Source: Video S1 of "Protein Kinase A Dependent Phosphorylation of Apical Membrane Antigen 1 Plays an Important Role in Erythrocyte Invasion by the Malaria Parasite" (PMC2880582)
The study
The authors ask whether the short cytoplasmic tail of AMA1, a transmembrane protein of the merozoite (the form that invades red blood cells), is phosphorylated, by which kinase, and whether this matters for its function. They use biochemical assays and transgenic parasites grown in human erythrocytes.

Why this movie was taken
To watch live parasites that depend on a mutant AMA1. 3D7 parasites carry their own AMA1 plus an added copy from the W2mef strain with a TY1 tag and serine 610 of the tail changed to alanine (AMA1-S610A-TY1). R1 peptide is present; it binds and disables the 3D7 AMA1 but not the W2mef version. The images are greyscale transmitted light in a single panel, with no fluorescent marker; the tag is not visible. The printed clock runs from 0 to about 117 s over 148 frames, roughly 0.8 s apart. No scale bar is given. "Unregistered" is a software watermark.

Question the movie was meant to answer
What do merozoites relying on the mutant AMA1 do around erythrocytes, what happens to the erythrocytes, and when?

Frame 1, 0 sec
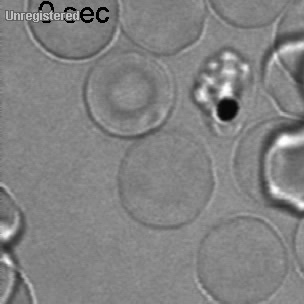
A segmented *P. falciparum* schizont appears poised to release its merozoites among uninfected erythrocytes. Its refractile bodies are packed around one dense clump of haemozoin, the crystallised haem left from digested haemoglobin, and a faint outline around the cluster is probably what remains of the host cell and vacuole boundary. I see no clearly free merozoites, so egress has probably not begun, though a still image cannot exclude very early rupture. The neighbouring erythrocytes have smooth contours, one with a central dimple, giving an undisturbed baseline.

In other live-imaging work, released merozoites stay invasive for only minutes. They attach, deform the red cell, turn their apical end toward it and enter within tens of seconds; the erythrocyte often crenates afterwards. AMA1, released from micronemes onto the merozoite surface, binds the RON complex that the parasite inserts into the host membrane, helping to form the moving junction through which the parasite's actomyosin motor drives it inward.

Here R1 should disable the native 3D7 AMA1, leaving entry dependent on the S610A copy. If the tail's serine 610 is needed, merozoites might contact and deform cells yet fail to enter. Successful entry would argue against a strict requirement.

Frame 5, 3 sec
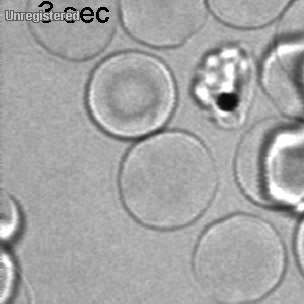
The schizont is still holding its merozoites: over these three seconds they stay packed against the single haemozoin mass, and none can be seen leaving or touching a neighbouring erythrocyte. The merozoites look brighter and more distinct, but the uninfected cells' rims change contrast at the same time, so a focus shift explains this better than swelling or loosening inside the schizont.

The new focus shows the thin envelope better, running along one flank and around the haemozoin end, which strengthens the reading that a boundary still encloses the cluster. Whether it is host membrane, vacuole membrane or both cannot be told here. In other work, parasite kinase signalling and proteases break down the vacuole and then the host membrane and its skeleton before a sudden release; those steps may be under way, but nothing visible shows it. The erythrocytes remain smooth, and the mutant AMA1 has not yet been tested.

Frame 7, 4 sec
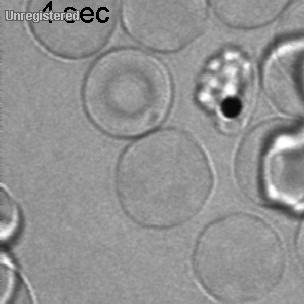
The schizont has still not ruptured: its merozoites keep the same arrangement against the haemozoin and none comes free. The whole cluster, haemozoin included, shifts slightly as one body, which suggests its contents are still held together. The envelope remains traceable along the flank and around the haemozoin end. Rims of uninfected erythrocytes change contrast in the same second, so the apparent shrinking of the bright merozoite bodies is again best read as focus, not as compaction before egress.

The dimpled erythrocyte carries a small dark spot just inside its margin, near its contact with the neighbouring red cell. It was already there at 0 seconds and was lost from view at about 3 seconds, when the focus was different, so it is a standing feature of this cell and not an arrival. It could be a local membrane irregularity, an inclusion or a small parasite, and should not be counted as invasion. With no merozoite seen released, the S610A AMA1 is still untested.

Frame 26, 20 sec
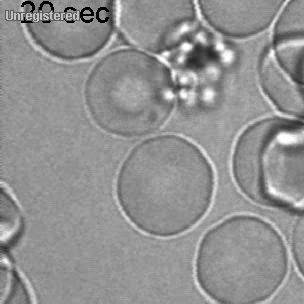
The schizont has ruptured, throwing its merozoites among the neighbouring erythrocytes. Until about 16 seconds a boundary is still traceable along one flank while the parasites shift within it. At 17 seconds the cluster abruptly becomes rounder, the merozoites look jumbled around the haemozoin, and that flank line is no longer clear. It then stays a compact ball until 19 seconds. In other work, vacuole rounding and rupture come before the red cell membrane opens (PMC11731718), so this may be the vacuole giving way while an outer membrane still holds, though which membrane broke cannot be told here.

The release itself falls within one interval of about 0.8 seconds: by 20 seconds at least a dozen separate bright bodies have spread out, and the haemozoin, now blurred and probably lifted out of focus, has moved by roughly six-tenths of a red cell diameter, mostly toward the erythrocyte above and partly toward the dimpled one. In other work, stored pressure and curling of the host membrane expel merozoites this abruptly; neither can be seen here.

Several merozoites now touch or overlap the dimpled erythrocyte's margin, but overlap is not entry, and contact may simply reflect where they were thrown. The erythrocytes remain smooth. The dark spot inside the dimpled cell predates release. S610A does not block egress; its test in invasion starts now.

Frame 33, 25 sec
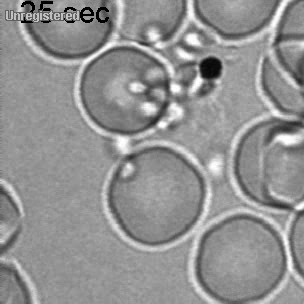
The released merozoites have dispersed from the burst schizont and are now contacting several erythrocytes, leaving the haemozoin behind as a compact dark ball. Most of the spreading takes about two seconds, so expulsion probably drove it more than parasite motility. Small ring-like bodies beside the haemozoin at 22-24 seconds are merozoite-sized and may be merozoites in another focal plane; membrane debris is possible.

Several merozoites stay at the dimpled erythrocyte's edge or over its face. One appears over the next erythrocyte at about 22 seconds and shifts to its margin by 25, while that cell is displaced slightly. This suggests surface contact, but drift or rolling could explain the movement as readily as active gliding. Dark creases near merozoites on the dimpled cell may be early membrane deformation, though overlap and refocusing can mimic it.

In other work, initial attachment and deformation can proceed without AMA1 function. I see no progressive entry or crenation, so S610A's role at the junction remains untested.

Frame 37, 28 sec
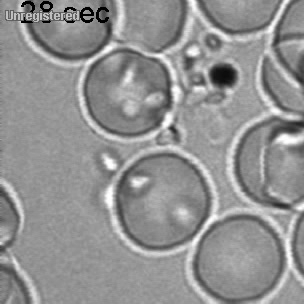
Merozoites are now exploring red cell surfaces, changing position and orientation within a second or so instead of settling at one spot. On the dimpled erythrocyte they appear over the face or along the rim and then shift, though individuals cannot be followed reliably at this frame rate. The next erythrocyte keeps one merozoite with a dark crease beside it, probably a local membrane dent. A second, just outside its opposite edge at 25 seconds, seems to have reached the margin and lies over its face by 28. Weak, reversible adhesion with rolling or motor-driven movement would fit; drift may contribute.

The dimpled erythrocyte becomes indented where it meets its neighbour at 28 seconds. Merozoite-driven deformation is possible, but so is pressing by the adjacent cell. More ring-like bodies now lie near the haemozoin, so ring shape alone does not mark a parasite inside a red cell.

Mutant-dependent merozoites can therefore make contact, but none visibly sinks in progressively and no erythrocyte crenates, so junction function remains unresolved.

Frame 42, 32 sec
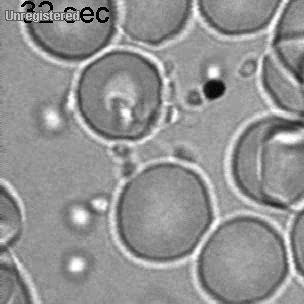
Merozoites are now sorting into those that keep hold of a red cell and those that let go. The erythrocyte below the dimpled cell loses both merozoites from its face: one slips past the far edge by about 31 seconds, while the other wavers at the rim before separating. Its surface is smooth again, so the earlier crease marked at most a brief dent, not commitment to entry. The freed parasites move away with others in roughly the same direction, which suggests drift more than motility.

The dimpled erythrocyte remains heavily engaged. Merozoites line its schizont-facing edge, and by 32 seconds a curved fold surrounds one over its face, probably a deeper membrane deformation, though overlap with the dimple could contribute. Its earlier indentation against the adjoining red cell disappears as the two part, favouring cell-to-cell pressure.

Deformation with the S610A protein present therefore looks increasingly likely, but this step often survives AMA1 inhibition in other work. I see no progressive entry or crenation.

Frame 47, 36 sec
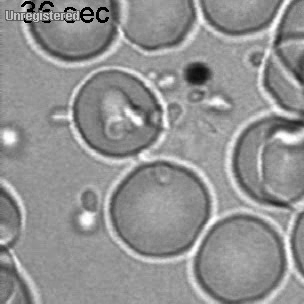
The dimpled erythrocyte's membrane is now being visibly deformed, probably by the merozoites working on it. New dark creases appear near its schizont-facing side at about 36 seconds and change shape within a second, beside a bright merozoite and a ring-like body just inside the rim. A fixed dimple would not shift this fast, although cell tilt and refocusing may contribute. The curved fold I described at 32 seconds soon closes into a ring, so part of it may have been a merozoite's outline.

On the opposite rim, a merozoite seems to stay near one spot while appearing round, then rod-like and end-on to the membrane. That suggests a tethered parasite pivoting, possibly seeking apical contact, but its apex cannot be identified. The erythrocyte below regains a small ring-like merozoite over its face, probably from the pair between the two cells, without denting.

Adhesion and deformation persist with mutant AMA1 present, but the ring-like bodies could lie above or below the cells; I see no stepwise entry or crenation.

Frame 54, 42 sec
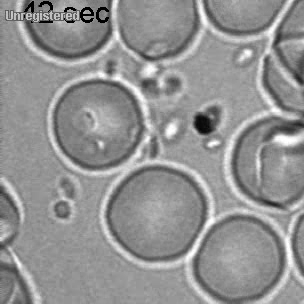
The dimpled erythrocyte goes through a strong bout of deformation and then abruptly recovers. Between 36 and 40 seconds, long creases run across its face toward the merozoite-rich edge and the cell becomes more oval. By 41 seconds it is round and the creases are gone, the elastic spectrin skeleton probably restoring its shape once the merozoites stopped pulling or let go. Because its original dimple also fades, tilting or turning over may contribute.

Small bodies remain over its face at 42 seconds, one near the centre and one lower down. In other work, a quiet pause after deformation precedes junction formation and entry, so these are the candidates to follow, but they could equally lie on the surface.

Elsewhere contacts are reversible. The rod-like merozoite on the opposite rim separates, so its tether was brief, and the erythrocyte below loses its merozoite without lasting change. Others reach the erythrocyte above, one overlapping its lower rim. Vigorous deformation thus occurs with S610A present; entry and crenation are not yet seen.

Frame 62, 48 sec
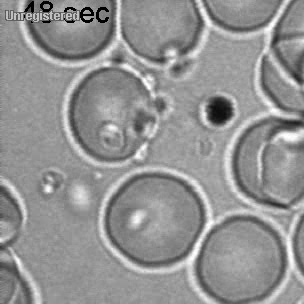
The dimpled erythrocyte is under renewed merozoite attack, and one contact on it now looks more durable. Its schizont-facing side rounds up at 43-44 seconds, then becomes creased from 45 as several merozoites gather there. By 48 seconds dark folds lie beside them and the edge is uneven, so the earlier recovery was only a lull. Repeated deformation fits apical adhesion plus actomyosin pulling, though crowding and cell tilt may add to it.

Of the two candidates from 42 seconds, the central one is no longer there by 44. The lower one keeps roughly the same place on the cell as a ring, brightens at 47, and at 48 sits inside a second faint outline. That could be a merozoite tightly held in a membrane pocket, perhaps forming a junction, but refocusing of a surface-bound parasite would look similar.

The erythrocyte above is notched at a merozoite on its lower rim, and the one below regains a merozoite over its face without denting. Definite entry and crenation are still absent.

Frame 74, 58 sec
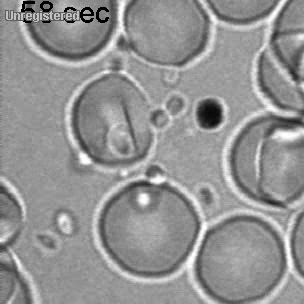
One merozoite over the dimpled erythrocyte's face now stands out as an invasion candidate, because its contact outlasts the crowd around it. The ring low on the cell stays in roughly the same place from 42 to 58 seconds, apart from brief obscuring by a bright neighbour and folds at 55-56, and ends inside a larger pale oval. A junction carrying it into a forming vacuole would fit, but so would a deep membrane pocket without entry. It is not the only lasting contact: a small dark merozoite-like body has sat on the rim facing the erythrocytes above since about 41 seconds.

The host membrane beside the ring also behaves differently. A crease first seen at 47 seconds is a lasting long line from 49, bends, joins branching folds at 56, and persists as one straight line at 58, after most schizont-side merozoites have left. Crowding therefore explains it less well; sustained pulling at the ring is plausible, though a tilted, folded cell remains possible.

Other contacts come and go: the erythrocyte above smooths by 53 after its merozoite leaves, is notched by another at 54-55, and by 58 has one hanging from its rim with little dent, while the one below loses one and gains others. With S610A present, entry is possible but unproven; no crenation is visible.

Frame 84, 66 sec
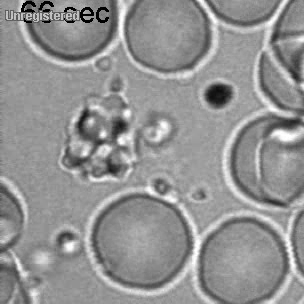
The dimpled erythrocyte is now crenating (echinocytosis), the first lasting host response in this movie. At 60 seconds, folds branch around the persistent ring. By 62 the rim on the side away from the haemozoin is pulled into a corner, by 63-64 the outline is lobed, and by 66 the cell is knobbly and looks smaller. The change spreads from local folds to the whole cell in about six seconds, with few merozoites still on it, so crowding cannot explain it. One of those few is the body on the rim facing the erythrocytes above: as the dimpled cell moves away from them it travels along, the host rim drawn to a blunt peak beneath it, so it is truly attached and is a second possible trigger. Neighbours in the same medium stay smooth, pointing to a parasite-triggered response; one of them keeps a merozoite on its rim throughout.

In other work, crenation follows rhoptry discharge and still occurs when R1 or a RON2 peptide blocks AMA1, so it does not prove entry. It fails without external calcium, yet chelating calcium inside the red cell does not stop it, so rhoptry material inserted in the membrane is a proposed cause (PMC4344246). There, crenation began on average 31-38 seconds after entry was complete. This ring had been in place only about 18 seconds, which fits normally timed entry there poorly. It is traceable to about 62-63, then lost among folds, so entry supported by S610A remains unproven.

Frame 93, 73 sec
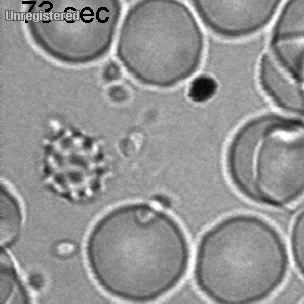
The dimpled erythrocyte has passed from coarse buckling to full echinocytosis. Its large lobes break up into many small projections by about 68 seconds, and by 73 these cover a compact, rounded cell fairly evenly, its diameter now about seven-tenths of what it was. Such whole-surface remodelling goes far beyond a local dent. It probably reflects parasite material added to the membrane, changed ion and water balance, or both, with rearrangement of the spectrin skeleton. It continues with hardly any merozoites still attached, so widespread pulling is not needed; the body on the rim facing the erythrocytes above does stay on among the spicules. Spicules now hide the candidate ring, leaving S610A-supported entry unproven.

The smooth erythrocyte below shows what non-committed contact looks like. A merozoite overlaps its upper rim at 67 seconds, lies outside at 68-70, and a pocket-like body appears just inside the rim at 73 beside another parasite. That may be a fresh indentation, but the earlier reversal argues against calling it entry. Two merozoites also touch the erythrocyte above, without crenation. A bright pair beside the echinocyte tumbles freely, still unattached to any host.

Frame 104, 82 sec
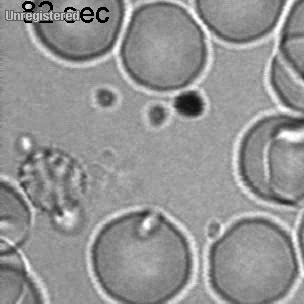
A second erythrocyte, the one below the echinocyte, is now under sustained merozoite contact. At 75-76 seconds a bright merozoite moves from its rim into the pocket-like region just inside. By 78-79 it lies well over the face, more than halfway from rim to centre, but by 80 two bodies are back near the rim, and at 82 an elongated one points inward beside a dark notch. This contact outlasts the earlier reversal, and the notch fits apical attachment with local denting. The back-and-forth movement argues against steady, junction-driven entry; the cell otherwise stays smooth. The erythrocyte beside it also gains a small body at its rim from 79, with a slight dent.

The echinocyte has not recovered. Its projections look fainter by 82, probably because focus has changed. One merozoite-like body has stayed at its upper edge since before crenation began. Another reaches its lower edge by about 78, too late to have triggered crenation.

Elsewhere, the two parasites at the erythrocyte above let go and separate. The tumbling pair follows the echinocyte with faint strands and then dims. S610A-supported entry remains unproven.

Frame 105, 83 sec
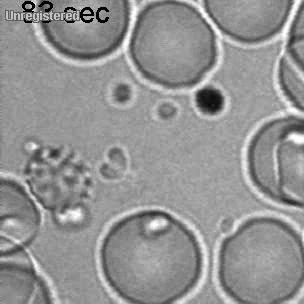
The merozoite on the erythrocyte below the echinocyte has probably swung from end-on to lying along the membrane. It keeps almost the same place relative to the cell, but its long axis now runs roughly parallel to the rim, and the dark notch has given way to a continuous margin. A closed margin over a parasite is what finished entry would look like, but a single-second turn with no inward progress fits pivoting or rolling over the face equally well. The cell stays smooth.

The echinocyte's knobs are distinct again, so its surface has not smoothed and recovery has not begun. The tumbling pair also reappears as two joined bodies, so it had gone out of focus, not dispersed.

The neighbouring erythrocyte stays slightly dented where the small body touches its rim. The erythrocyte above is flattened beside the haemozoin, which has just moved along its edge, suggesting passive contact. Neither is evidence of invasion, and S610A-supported entry remains unproven.

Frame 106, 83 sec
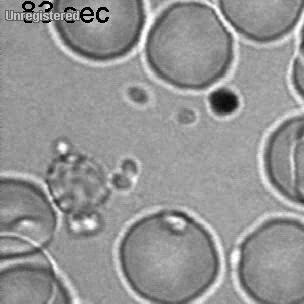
The merozoite on the erythrocyte below the echinocyte remains attached, but does not advance. Nearly the whole field shifts together in under a second, yet the parasite keeps its place just inside that cell's rim, so adhesion is holding it. It tilts slightly, and the cell stays smooth, as expected for surface contact or a shallow pocket; entry is still not shown.

The neighbouring erythrocyte largely loses its small dent, and a bright body now lies farther along its rim. This may be the same merozoite slipping or rolling along the membrane, though a second parasite coming into focus is possible. Either way, the dent was reversible. The erythrocyte beside the haemozoin also rounds up, supporting passive contact.

The echinocyte stays knobbly, its spicules softened by focus. The bodies at its two opposite edges both shift slightly around it in the same direction, so it probably turned with merozoites stuck to its surface.

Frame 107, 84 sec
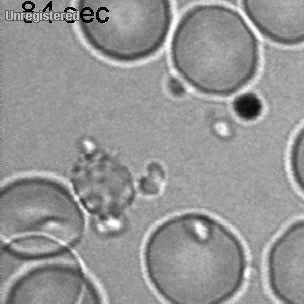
The merozoite on the erythrocyte below the echinocyte has turned again and now sits slightly farther inside the outline. Allowing for the whole field drifting together, it moves inward by a small fraction of the cell's width, and its long axis swings from roughly parallel to the rim to more nearly pointing inward. The host rim is closed and smooth beyond it. Early entry would fit, but so would a parasite pivoting over the face on a short tether; it has moved back and forth before, so one small step is not proof of junction-driven penetration by S610A-dependent machinery.

The other contacts are changing faster. The body on the neighbouring erythrocyte has apparently let go and now touches the opposite cell across the gap, showing how weak that adhesion was. A previously free body reaches the erythrocyte beside the haemozoin, without clearly denting it. The echinocyte remains knobbly, with bodies still at its edges.

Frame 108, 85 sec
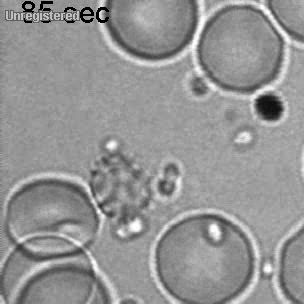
The merozoite on the erythrocyte below the echinocyte stays attached but makes no clear further inward progress. A current carries the upper cells nearly twice as far as this one in the same second, yet the parasite travels with its host, shifting only slightly along the rim. Its long axis now points more nearly inward, with the dark border gathered at that end. This could be an apex pressing into a membrane pocket, but a pivoting surface-bound parasite would look the same. The previous second's inward step has not continued, and entry with S610A AMA1 remains unproven.

The small body that had reached this cell's outer rim has come away again into the gap beside the neighbouring erythrocyte, leaving no dent, so it has now left both cells within two seconds. The bodies on the echinocyte, by contrast, move with it, so some merozoites probably still adhere. The echinocyte remains fully spiculated, while the free body near the haemozoin turns and drifts away.

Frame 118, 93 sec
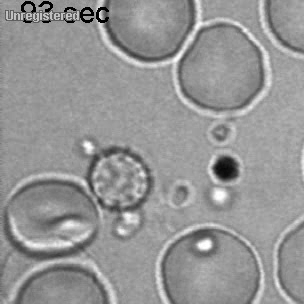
The echinocyte is rounding into a sphero-echinocyte: its uneven, lobed edge becomes nearly circular by 91-93 seconds, with fine projections spaced around the rim. Its diameter, roughly two-thirds that of its smooth neighbours, is much the same as when spicules first covered it, so most of the shrinkage is over and the change now is mainly in the surface. Focus sharpens the view, but the rounder outline builds over several seconds and fits continuing membrane and skeletal rearrangement. Recovery has not begun. Merozoites still cling at two places, while the tumbling pair only rests against its edge and drifts off, so the hidden candidate's entry remains unresolved.

On the erythrocyte below, the attached merozoite makes its longest smooth inward run since 85: from about a third of the host radius inside the rim it moves to about six-tenths by 90-91 seconds, then turns back and is near a third again by 93, shifted sideways and surrounded by a dark border. Entry takes about ten seconds in other work (PMC4344246) and does not run backward. This reversal, on a still-smooth host, fits sliding or pivoting over the face on a tether better than junction-driven entry.

The erythrocyte near the haemozoin stays mildly faceted after the haemozoin departs, so passive pressing does not explain its whole shape; it is not crenating. The merozoite at its edge detaches and turns ring-like as it drifts, supporting my earlier suspicion that some rings are free parasites.

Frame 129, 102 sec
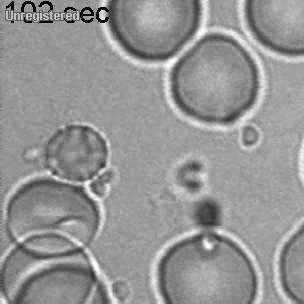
The echinocyte remains compact and does not recover over these nine seconds; its fainter spicules from 99 seconds coincide with a flatter focus, and its diameter barely changes. The bodies at its two edges move around it in the same direction as it shifts, so they stay bound while the cell turns. One then gives way: the merozoite-like body held at the rim since about 41 seconds, before crenation began, is separating by 102 after roughly a minute of contact. Prolonged adhesion therefore need not lead to entry, though it says nothing about whether the hidden candidate entered.

The merozoite on the erythrocyte below has now held on for over 20 seconds. It elongates inward at 97, returns near the rim by 99, then appears as a smaller bright core within a ring at 102. The rim over it is slightly peaked at 99, just before the drifting haemozoin touches there at 100, so pulling by the parasite is possible at first, with the haemozoin confusing the view afterwards. A membrane pocket remains likelier than completed entry; the host is not crenating.

At the erythrocyte above, a merozoite touches, separates and touches again, with only a slight dent. It alternates between ring-like and bright, further evidence that rings need not be intracellular. S610A-supported entry remains unproven.

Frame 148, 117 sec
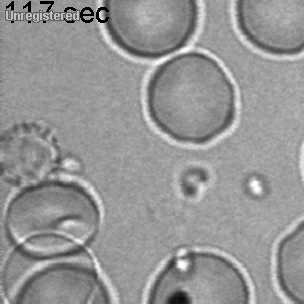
The movie ends with merozoites able to attach, dent and trigger crenation, but with no clear entry. The merozoite on the erythrocyte below the echinocyte has now kept contact for about 40 seconds: the drifting haemozoin hides it at 107, but it reappears near the same rim and at 117 sits just inside, with a second bright body or raised membrane at the margin. The host stays smooth, so a stalled attachment or shallow pocket fits better than invasion.

At the erythrocyte above, a merozoite presses into a shallow dent at 104, then leaves by 107 and drifts off, another reversible contact. The echinocyte loses one long-held body, clear of it by 104, keeps another attached, and still has not recovered; its spicules stand out more at 115-117, though focus changes too. Recovery would not be expected yet, since crenated cells normally take 5-10 minutes (PMC4344246).

This pattern suggests a late block, around junction formation or entry, if S610 phosphorylation is needed. It resembles merozoites lacking protein kinase A, which cannot phosphorylate S610 and often stay attached, and sometimes cause crenation, without entering (PMC6786871). Hidden entry into the echinocyte cannot be excluded, and one movie without a matching wild-type control cannot settle it.

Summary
A *P. falciparum* schizont releases merozoites that must find, grip and enter red cells. Entry is driven by actomyosin through a junction to which AMA1 contributes. Here the schizont rounded up at 17 seconds, held its merozoites until 19, burst within the next second, and they had dispersed by 20-25 seconds. They touched several erythrocytes, but most contacts were brief. The dimpled erythrocyte was most heavily engaged. It creased strongly at 36-40 seconds, recovered by 41, then folded again from 45 around a persistent ring-like body traceable from 42 to about 62, while a second merozoite-like body held its rim from about 41. Its folds spread at 60-66 seconds into whole-cell crenation (echinocytosis). By 68-73 seconds it had shrunk to about seven-tenths of its diameter; by 93 it was a round sphero-echinocyte of the same size, and it had not recovered at 117. The rim body came off at 102-104. The erythrocyte below kept a merozoite from about 75 seconds to the end. That parasite twice moved more than halfway from rim to centre (78-79 and 90-91 seconds) and came back each time, and the cell stayed smooth. With native AMA1 presumably disabled by R1, egress, attachment, apparent deformation and a lasting host response all occurred, but no merozoite visibly completed entry.

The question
Merozoites relying on AMA1-S610A were released by 20 seconds, contacted erythrocytes from 20-25, and probably deformed one between about 28 and 58. That cell crenated from 60-66 seconds and stayed crenated; the others did not. A merozoite on the cell below stayed attached to 117 seconds without clear penetration.

The movie answers the behavioural question partly. Release, contact and crenation are clear (20, 28, 66, 83 and 117 seconds); failed entry is likely but unproven, because spicules hide the ring candidate seen at 58. Crenation does not argue for entry, since it also occurs when R1 blocks AMA1, and it normally starts 31-38 seconds after entry is complete (PMC4344246), whereas this ring had been in place only about 18 seconds. Lack of recovery is uninformative, as crenated cells normally take 5-10 minutes. Failure would fit a late defect at junction formation or entry, like that of merozoites lacking protein kinase A, which cannot phosphorylate S610 (PMC6786871). Without a wild-type W2mef AMA1 control under R1, it cannot be assigned to serine 610 or its phosphorylation.

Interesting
Crenation did not follow contact time. One erythrocyte collapsed about 40 seconds after release, while another stayed smooth through about 40 seconds of contact. A discrete trigger, such as rhoptry discharge, may matter more than touch. Confidence is moderate, from one crenated cell. Loading host cells with Fluo-4 would test it: in other work a point-like signal at the merozoite apex, taken as rhoptry discharge, was nearly always followed by crenation (PMC4344246).

The dimpled erythrocyte recovered within about a second at 41 seconds, but not after 60. Elastic denting may therefore precede a separate change in membrane, volume and skeleton. Confidence is moderate for the two phases and low for the mechanism, since tilting could aid the first recovery. Chelating host calcium did not prevent crenation in other work (PMC4344246), so following cell volume together with a membrane label for rhoptry lipid would be more telling.

One merozoite-like body gripped the dimpled erythrocyte for about a minute, from some 20 seconds before crenation until 102-104 seconds, and another arrived at about 78 and stayed. Firm grip therefore did not require the altered echinocyte surface and did not lead visibly to entry. These parasites may have been attached by their apex and stalled. Confidence is low to moderate. Labelling RON4 would show whether such stalled parasites have built a junction.

